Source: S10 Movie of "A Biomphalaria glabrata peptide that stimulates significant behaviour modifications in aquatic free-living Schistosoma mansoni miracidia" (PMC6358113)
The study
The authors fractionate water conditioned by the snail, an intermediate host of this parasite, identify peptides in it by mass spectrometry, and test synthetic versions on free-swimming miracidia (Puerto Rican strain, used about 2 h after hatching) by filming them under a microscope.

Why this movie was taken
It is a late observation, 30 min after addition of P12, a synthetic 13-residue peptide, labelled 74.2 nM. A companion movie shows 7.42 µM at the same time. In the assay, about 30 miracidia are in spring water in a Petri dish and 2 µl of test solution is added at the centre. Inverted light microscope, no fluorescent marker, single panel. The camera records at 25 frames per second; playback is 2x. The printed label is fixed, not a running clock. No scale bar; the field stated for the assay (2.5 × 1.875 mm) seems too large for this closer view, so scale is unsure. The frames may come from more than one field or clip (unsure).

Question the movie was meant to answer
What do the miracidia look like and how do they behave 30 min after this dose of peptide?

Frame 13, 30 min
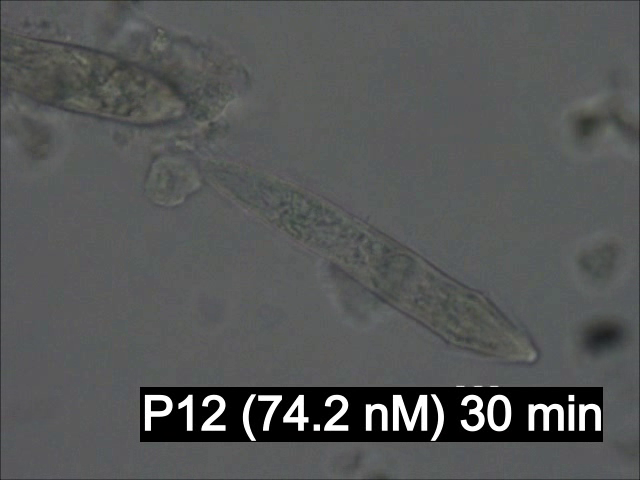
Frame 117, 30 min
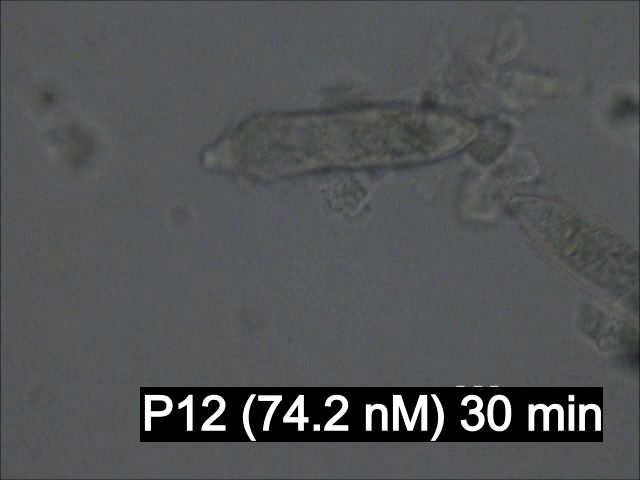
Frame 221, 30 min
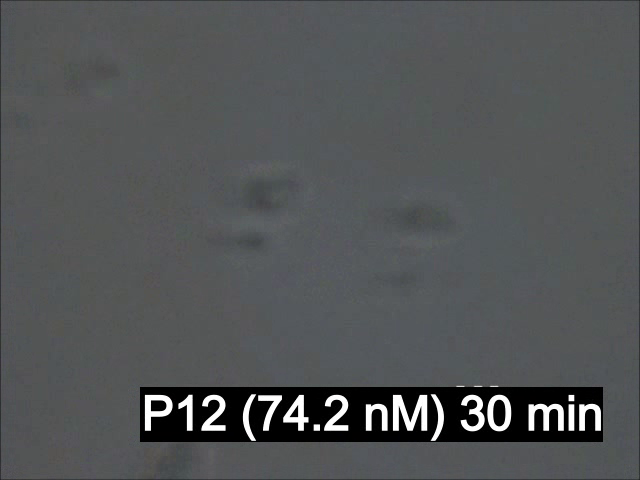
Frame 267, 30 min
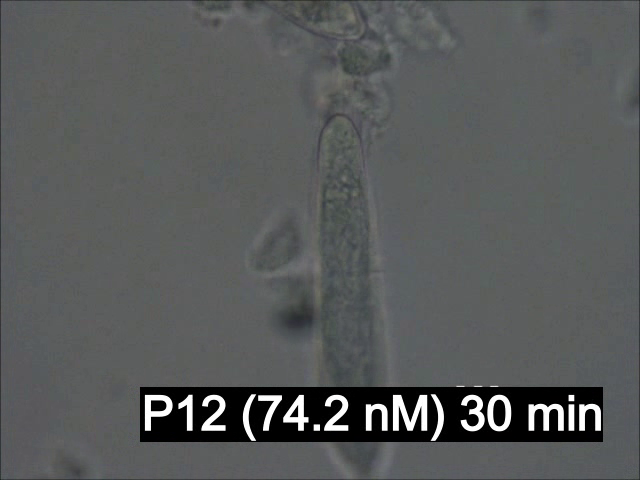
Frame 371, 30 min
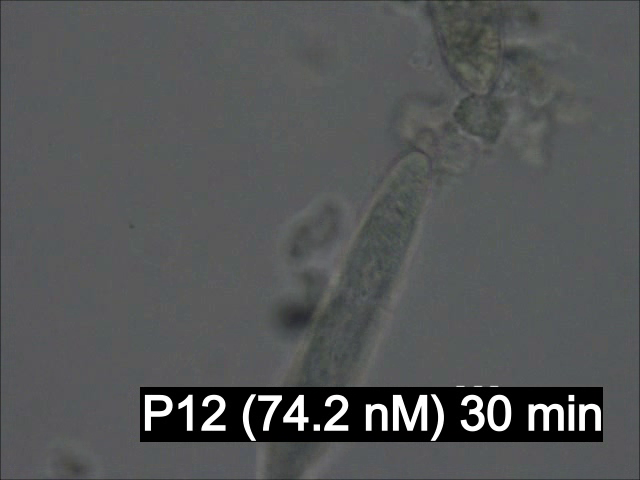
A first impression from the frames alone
Two larvae stay joined tail to tail by an extensible granular tether that transmits pull and push. Seen: the two tails face each other across granular material from the early tow to the last frame. The neighbour's tail is dragged when the first larva shortens and returns when it lengthens. The link stretches into strands (around frame 403) but never clearly breaks. Established: miracidia are solitary swimmers, their penetration glands open at the front, and the epidermal plates come off at transformation. Inference: rear-end stickiness is therefore unexpected. It could come from partly shed plates holding on to each other, exposed new surface, or secretion. Such tethering could by itself stop swimming and be mistaken for a behavioural effect of the peptide.

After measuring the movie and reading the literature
Two larvae tethered tail to tail by debris
Two schistosome larvae in this movie are stuck together by their rear ends through a small clump of particles, so that in six of six contractions one drags the other's tail; the clump is most likely leftover preparation debris rather than a peptide effect, although its nature was never tested.

What cannot be tested comes first. The clump was not identified, and no untreated larva was filmed closely at 30 min. Its origin, and any role of the peptide, are inference.

Two miracidia in S10 are joined rear to rear. The pointed papilla is at each free end, and the blunt rears meet at vesicle-like and granular pieces around one dark granule. The arrangement is present whenever the junction is in view and in focus, to the last frame.

The joint carries pull. With the stage still, the granule jumps 50-86 px towards the first larva six times while a blob on the dish moves 2 px or less. In six of six, that larva goes from long to short and bulbous, and the neighbour's tail moves with the granule. So this is neither chance overlap nor a clump glued to the dish. The last three amplitudes are approximate, and an automatic width measure correlated only moderately with the pull (r=-0.43).

Two parts of the first reading fail. In eight of eight readable frames the tails stay 80-90 px apart, although only two are contracted frames; the 'strands' near frame 403 are motion-blurred, and the larva's own tail narrows there. Push is not separable from recoil or the neighbour's swimming.

What is the glue? Similar loose particles lie around and fill the same-dose low-magnification movie. The one S9 larva, at 100 times the dose, has a rear clump that moves with it over a fixed background, closely in one axis and moderately in the other. Larvae were hatched from a pellet of liver tissue and eggs, and PMC4723143 says such tissue could attach to hatched miracidia. In S. japonicum the rear plate lacks cilia and the hatching sac is viscous. I infer lodged preparation debris, at about 70%. Cilia remain on both bodies and debris also sits at a flank, so shed plates or a special secretion are less likely, but they are not excluded: three of four larvae viewed closely carry rear clumps, and all were treated.

Tethering as a general cause of stopped swimming is not supported: the one lone S9 larva also stays in place. For this pair, failure to swim away is confounded by joining.

The paper's P12 results and Discussion, Figs 2, 3 and 5, S3 Table and S1-S2 Fig legends do not mention joined larvae. Six searches found none. The decisive test is to count rear clumps and joined larvae in debris-free, untreated larvae of equal age.

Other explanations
1) Early transformation (partly shed plates or new surface as glue), about 18%, untested. FOR: the paper ties extension/contraction to transformation and later plate shedding; vesicle-like pieces in the clump. AGAINST: cilia remain on the flanks of both larvae (frames 49, 105, 663); no cilia seen on clump pieces at this resolution.
2) Rear secretion, about 7%, untested: fits the location; no release seen.
3) Chance overlap without attachment, <3%: against it, the neighbour's tail follows in 6 of 6 contractions.
4) Clump fixed to the dish, <3%: it moves 50-86 px relative to the dish blob in 6 of 6 events.
5) Tethering as general cause of the stopped swimming: not supported by the 1 lone S9 larva, which stays in place without a partner. That larva also has a clump, so drag from debris is not excluded.

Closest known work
Nearest: PMC4723143 (opened): says contaminating mouse liver tissue on eggs could have attached to hatched S. mansoni miracidia. Same: debris on larvae. Differs: an inference in a proteomics paper, no image, no joining. Left as new: one filmed pair joined rear to rear with pull transmitted, in 6 of 6 contractions; probably a preparation artefact.
PMC2575399 (opened): S. japonicum hatching, viscous sac contents, unciliated rear plate; no tethering.
PMC12704881 (opened in part): P12 and miracidial behaviour; nothing on attachment in the passages returned.
PMC9589101 (opened in part): aggregation as track counts, not joining.
Six searches showed no report of tethered miracidia; they cover titles and abstracts of openly licensed papers only.

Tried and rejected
Width proxy for A: too noisy; replaced by before/peak pictures and a fixed-window area for all six events, itself imperfect (event 1, frame 283). Template tracking of the neighbour's tail: lost as its view changed, so tips were read by hand. Frames 735-829: plug tracks, dish reference does not. Joined pairs at low magnification in S1, S6, S8: not resolvable. Extensible link: not seen in 8 readable frames. Push: could not be separated from recoil or swimming.

